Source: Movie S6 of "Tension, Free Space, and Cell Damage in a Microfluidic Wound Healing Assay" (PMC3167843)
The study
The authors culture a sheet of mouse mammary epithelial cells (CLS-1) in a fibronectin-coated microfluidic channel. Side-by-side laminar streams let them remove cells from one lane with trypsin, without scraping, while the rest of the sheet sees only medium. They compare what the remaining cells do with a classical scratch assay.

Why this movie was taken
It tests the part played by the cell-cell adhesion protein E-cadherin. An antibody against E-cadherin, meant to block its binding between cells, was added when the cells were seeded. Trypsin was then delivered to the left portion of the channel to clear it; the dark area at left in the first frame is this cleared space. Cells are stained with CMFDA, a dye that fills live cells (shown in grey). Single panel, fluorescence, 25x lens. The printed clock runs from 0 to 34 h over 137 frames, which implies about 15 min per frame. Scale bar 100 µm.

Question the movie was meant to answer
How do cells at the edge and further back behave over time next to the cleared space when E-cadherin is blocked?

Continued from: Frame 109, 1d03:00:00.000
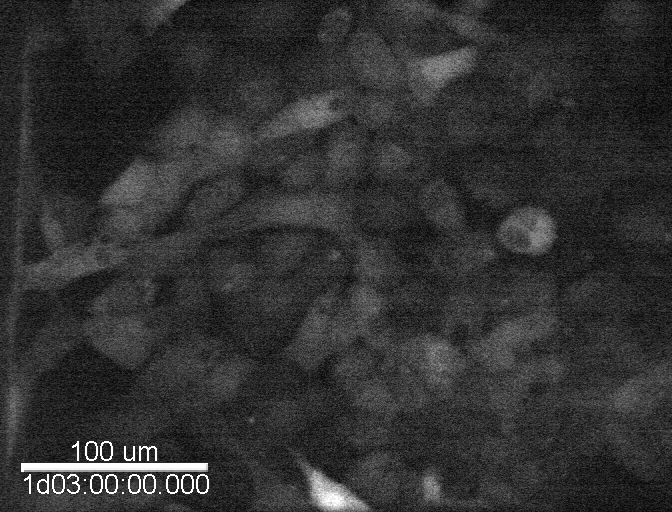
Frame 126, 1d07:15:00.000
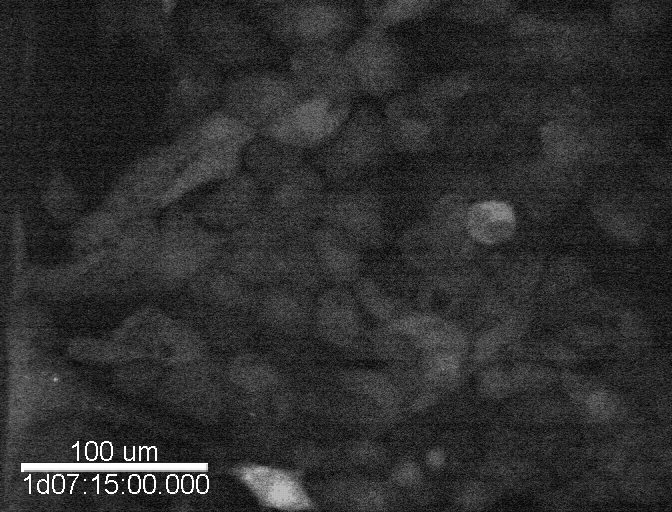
The head-to-tail stream breaks up as its leader loses the wall, so reaching this boundary does not hold a cell. By 1d03:45 the cavity-bearing cell has pulled back from the wall, become compact and turned. It then sends out an oblique process and travels roughly 40 µm along the lane, meeting the wall at a new place by about 1d06:30. The cell stretched behind it shortens instead of following. Separate steering therefore now looks likelier than sustained pull through junctions, and my "streams" were transient.

A large, flat cell then crosses the lower lane behind a broad front between about 1d04:30 and 1d07:15, probably by lamellipodial spreading, and covers much of the open ground there. The upper gap persists beside the oblique band, where a slit opens and then narrows, so coverage shifts rather than completes.

The brightest cell retracts its long process and moves about 30 µm toward the wall. The vacuolated cell turns blocky, then rounds again after shifting about 20 µm, so it is still deforming despite possible damage.

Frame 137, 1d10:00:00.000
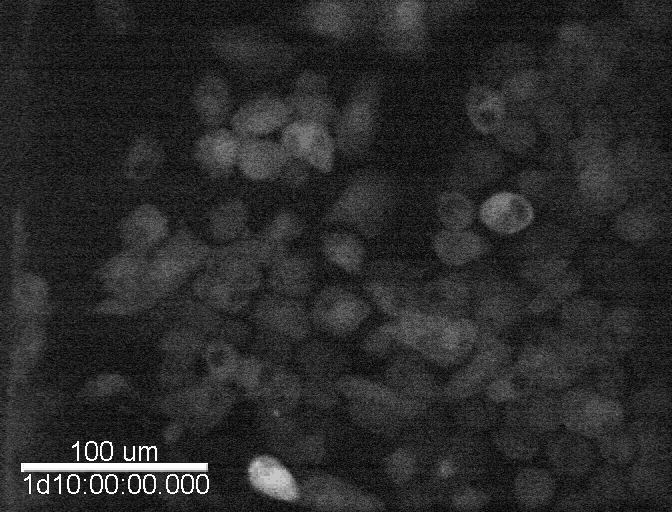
The layer is losing its hold on the substrate and pulling in, first locally and then almost everywhere at once. From about 1d07:45 the oblique band shortens. Rounded cells appear along it by 1d08:15, and it bunches into a clump by 1d09:30. Over the same period rows deep in the layer reverse their earlier outward creep and shift about 10 µm away from the cleared side, and dark gaps open among them from about 1d09:00. The steepest change comes in the last half hour: spread cells across the field become compact, the followers' last extension toward the wall withdraws by tens of micrometres, and much of the covered lane reopens. Actomyosin contraction probably outpulls failing integrin adhesions.

Rounding this synchronous, deep in the layer as well as at the front, points to a shared cause such as medium, temperature or residual protease, rather than free space or E-cadherin block alone; the movie cannot identify it. Most cells retain CMFDA, so widespread membrane rupture is unlikely. Some rounded cells stay clustered, consistent with residual adhesion, though touching does not prove junctions. The vacuolated cell's cavity looks larger, and the brightest cell elongates before contracting into a pear shape. A few cells remain along the wall.

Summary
Epithelial cells move by actin-driven protrusion and integrin traction. E-cadherin normally links neighbours' actin so that a sheet shares this pull, and here an antibody targets that link. Border cells, many rounded at first, spread within 30 min and move outward by 1h15. Between about 2h30 and 6h, contacts break, sometimes re-form and break again, tails release, and cells leave mostly one at a time. Escaped cells then turn, touch and part, so free space draws cells out without fixing each cell's direction. The first of them reach what is probably the side wall between about 7h15 and 9h30 and align along it. From about 8h, cells farther back follow unevenly, sliding between neighbours; their drift is a few micrometres per hour and fades with distance from the border. By 18h30 a line of cells runs along the wall and dim followers occupy most of the lane. Coverage stays unstable: gaps persist or reopen, and head-to-tail files form and break up until about 1d07h. From 1d07h45 a band of cells contracts while deep rows reverse and shift inward, and between 1d09h30 and 1d10h cells across the field round up and the lane partly reopens. Failing matrix adhesion is probable, but its cause is unknown.

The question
The movie answers this partly. It clearly describes behaviour with the antibody present. Edge cells spread and lose hold of neighbours (0h to 3h30), then detach and crawl individually, with gaps behind them and changing directions (3h30 to 7h30). Cells farther back first reshape in place, then follow loosely from about 8h. Most of the lane is occupied by 18h30, but cover is incomplete and later lost (1d10h). Re-formed contacts and stretched tails and followers suggest that some adhesion remains. The same paper's untreated trypsin sheet (Movie S4) gives a useful contrast: its border stays mostly continuous and advances about 35 to 40 µm in 8 h, with few cells breaking away, while leftover cells on the far wall spread separately. That fits a role for E-cadherin in holding the border together. But the S4 sheet is visibly denser, and Movie S10, also described without antibody, shows spindle-shaped, loosely attached border cells, which its caption attributes to unstable trypsin flow. One movie of each kind, without a control antibody or junction marker, cannot separate E-cadherin block from density or trypsin exposure.

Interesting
1. Cells round up across the field in the last half hour, after deep rows have begun to pull inward. This could reflect a shared loss of integrin adhesion, medium failure or stress. I am confident of the rounding, not of its cause; S4 and S10 end before this time. Test it with fresh medium, an uncleared antibody-treated channel, and viability and paxillin markers.

2. Dark, round cavities appear in several cells, including one that crawls to the wall. They may be swollen macropinosomes, stress vacuoles or engulfed unlabelled cells. Similar cavities are clear in Movie S10, so the antibody is probably not needed for them. I am fairly sure that they exclude dye, but unsure what they are. Test with fluorescent dextran uptake, LAMP1 and membrane markers in confocal stacks.

3. Rounding is often followed by respreading rather than division. The brightest cell does this near 17h15, and the oval border cell after 4h15. One case stays open: two bright cells merge into a compact mass by 12h15, then two bodies part at 13h30 with a brief bridge at 14h. Overlapping cells separating is the simplest reading, but division is not excluded. I saw no other clear division, so the lane may fill mainly by spreading and migration; confidence is moderate, because dim divisions could be missed. Test with H2B imaging, a proliferation blocker and paxillin.

